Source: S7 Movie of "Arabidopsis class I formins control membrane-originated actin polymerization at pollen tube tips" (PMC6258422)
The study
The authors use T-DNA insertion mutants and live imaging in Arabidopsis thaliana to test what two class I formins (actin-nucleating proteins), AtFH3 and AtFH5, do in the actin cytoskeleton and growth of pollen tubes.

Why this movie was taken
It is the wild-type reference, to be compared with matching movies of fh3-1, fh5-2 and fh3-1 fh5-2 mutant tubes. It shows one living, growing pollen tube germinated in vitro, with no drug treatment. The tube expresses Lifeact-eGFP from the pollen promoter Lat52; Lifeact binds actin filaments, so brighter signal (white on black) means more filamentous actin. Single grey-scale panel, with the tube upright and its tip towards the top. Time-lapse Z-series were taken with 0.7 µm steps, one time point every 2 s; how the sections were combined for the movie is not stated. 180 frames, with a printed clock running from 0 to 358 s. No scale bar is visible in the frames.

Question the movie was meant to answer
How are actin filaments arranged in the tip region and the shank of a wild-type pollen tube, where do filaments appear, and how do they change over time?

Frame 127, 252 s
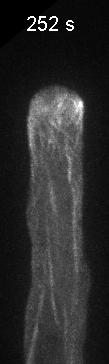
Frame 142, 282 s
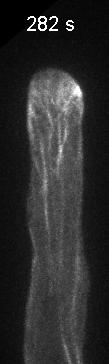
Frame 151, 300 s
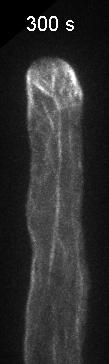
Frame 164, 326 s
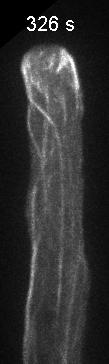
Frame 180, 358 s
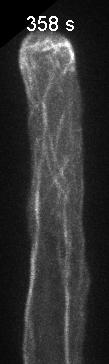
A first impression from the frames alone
A membrane-rooted actin focus passes from the pole to the shoulder as the tip grows past it. Seen: a strand touches the apical edge close to the pole at 306 s. It is a compact focus just beside the pole at 316 s, a splayed spike further round the dome at 326 s, and the centre of a fan at the shoulder by 336 s. Its sideways shift is roughly a quarter to a third of a tube width in 30 s, similar to the tip's advance over the same time. The shift is larger than the small sideways turn of the whole dome, and the focus gains almost no forward position while the pole moves on. An earlier shoulder focus also barely moves in the fixed view between 276 and 282 s while the tip advances. Established: in a tip-growing cell, new wall is added at or near the apex, so surface-anchored material is displaced toward the flank. Inference: a long-lived nucleation or capture site may be anchored to the membrane or wall and carried rearward by surface expansion. Shoulder-rich actin could then partly be a record of sites first engaged near the pole, not only of nucleation starting at the shoulder. Alternatively, the pole itself shifts the other way as the tube turns.

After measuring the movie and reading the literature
Actin spot shifts sideways off pollen-tube tip
In one growing pollen tube, a bright actin spot at the cell edge shifted in steps from near the front to the side, further than a simple model of the growing wall would carry it, but whether it stayed the same spot is not proven.

A growing pollen tube adds surface at its tip, so anything fixed to that surface should be left behind towards the flank. The first reader saw a bright actin focus pass from beside the pole to the shoulder and suggested it was such a passenger. The deciding test, a wall or formin mark followed beside the actin, cannot be run here; the cause is untested.

The sideways shift is seen, in one focus in one tube. A strand inside the dome at frames 150-151 reaches the apical edge at 152-154, condenses, and becomes a shoulder fan by 166-174. Its root moves from about 9 to 30.5 px from the pole in 30 s, 0.28 tube width sideways; an outline-free track gives 0.2. The dome centre moves only about 3 px, the other way.

The motion is stepped. The focus pauses, jumps 4 px at 320-322 s while merging with shoulder actin, then advances with the tip for ten seconds without net sideways motion. It gains about half the pole's forward distance, so 'almost no forward position' is too strong, and one continuous identity is unproven.

Edge actin elsewhere in this movie drifts the same way. With the episode removed, 7 of 7 windows point away from the pole, 6 with intervals excluding zero. Those 6 exceed the speeds recovered from a synthetic hemispherical tube whose spots ride the wall. The focus covers about 21 px, against about 6 in that model and at most about 15 at full tip speed.

Other measurements speak against a strong claim. During the episode the window 25 px from the pole shows almost no motion (0.12 px/s), and fixed-view flank slip is clear in only 3 of 12 windows. Two of eight shuffled windows gave intervals excluding zero, though with negligible correlation. Among three other Lifeact movies, fh3-1 repeats the direction weakly, fh5-2 gives conflicting answers, and the double mutant is unmeasurable.

Direction therefore fits surface displacement; speed and stepping suggest that one passively anchored site is not the whole account. Slip of actin and hand-over between sites are equally open, and projection is possible because the Z combination is not stated.

The source text passages and Fig 5, S7 Fig and Fig 4 report membrane-origin polymerisation and axial kymographs only. The nearest opened paper, PMC9232206, shows restricted formin mobility, but not travelling actin foci. Retrograde cable flow from formin sites is known in fission yeast (PMC2605553, abstract). What remains new is one measured case.

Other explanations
1. One passive wall- or membrane-anchored site (reader's inference): about 0.2. For: direction; pause at 312-318 s; small flank slip in the fixed view. Against: the hemisphere model carries a point from 9 to about 15 px in 30 s, and travel at full tip speed gives about 24 px, versus 30.5 measured, error about 3 px by my estimate (my arithmetic); jump; advance with the tip at 326-336 s. The smaller blob shift weakens this objection.
2. Hand-over between neighbouring actin structures: about 0.3. For: merging and jump at 320-324 s. Against: spot is present in every frame.
3. Rearward slip by polymerisation or myosin: about 0.3. For: population speeds. Against: small fixed-frame slip; no motor or formin test.
4. Projection of a strand on the near or far face, only seeming to lie on the edge: about 0.12. Z combination is not stated; the strand is first seen inside the dome.
5. Turning of the tube alone: about 0.05. Centre moves about 3 px; axis steady at -10 to -12 degrees.
6. Drift or splice: under 0.01. Flank outline unchanged on the left, 3 rows on the right.

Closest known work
Nearest opened: PMC9232206 (passages read). AtFH3 and AtFH5 extracellular domains have limited lateral mobility (mobile fractions 12% and 46.5% in leaf epidermis), and photoconverted formins were followed by kymographs along the pollen-tube periphery. Same: membrane sites of actin assembly, edge kymographs. Differs: follows formin near the subapex or in the shank, not an actin focus from the pole. Left as new: only a measured pole-to-shoulder shift of edge actin in one WT tube.
PMC6258422 (source, passages read): same movie, membrane-origin filaments, axial analysis. PMC4892729 (passages read): filaments growing from the apical membrane; axial kymographs. PMC7744591 (passages read): review of membrane-origin cortical bundles; no migrating foci in passages returned. PMC2684639 (passages read): dynamic apical network in lily and tobacco, actin focal point in moss. PMC13680279 (passages read): ATM2 stabilises actin-membrane contacts. PMC2605553 (not opened, abstract only): retrograde flow of formin cables from fission yeast tips.

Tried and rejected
Early outline fits were spoiled by the printed clock and discarded; clock rows were masked.
fh3-1: away from the pole in 8 of 8 windows at 4 s lag, all intervals excluding zero, but correlations only 0.08-0.13; at 8 s lag only 2 of 6 intervals exclude zero; fixed-frame right side inconsistent.
fh5-2: 6 of 8 windows away, 3 with intervals excluding zero, 2 the wrong way; left flank about zero in the fixed view although arc length gave -1.1 to -1.25 px/s. Unresolved, so not counted.
fh3-1 fh5-2: correlations 0.05 or less. No genotype comparison is drawn.
WT windows at -5 and -15 px had correlations below 0.1.
Time-shuffled WT gave correlations of 0.03 or less, but 2 of 8 bootstrap intervals still excluded zero, with peaks at the search limit, so intervals count only with higher correlations; WT at -15 and fh3-1 are weak on that rule.
Fixed-frame measure failed on the zero-speed synthetic at 60 px and reads 0 to -0.5 at true wall speed, so it is coarse.
S6 frames: continuous AtFH5 rim, no obvious migrating spot (by eye).

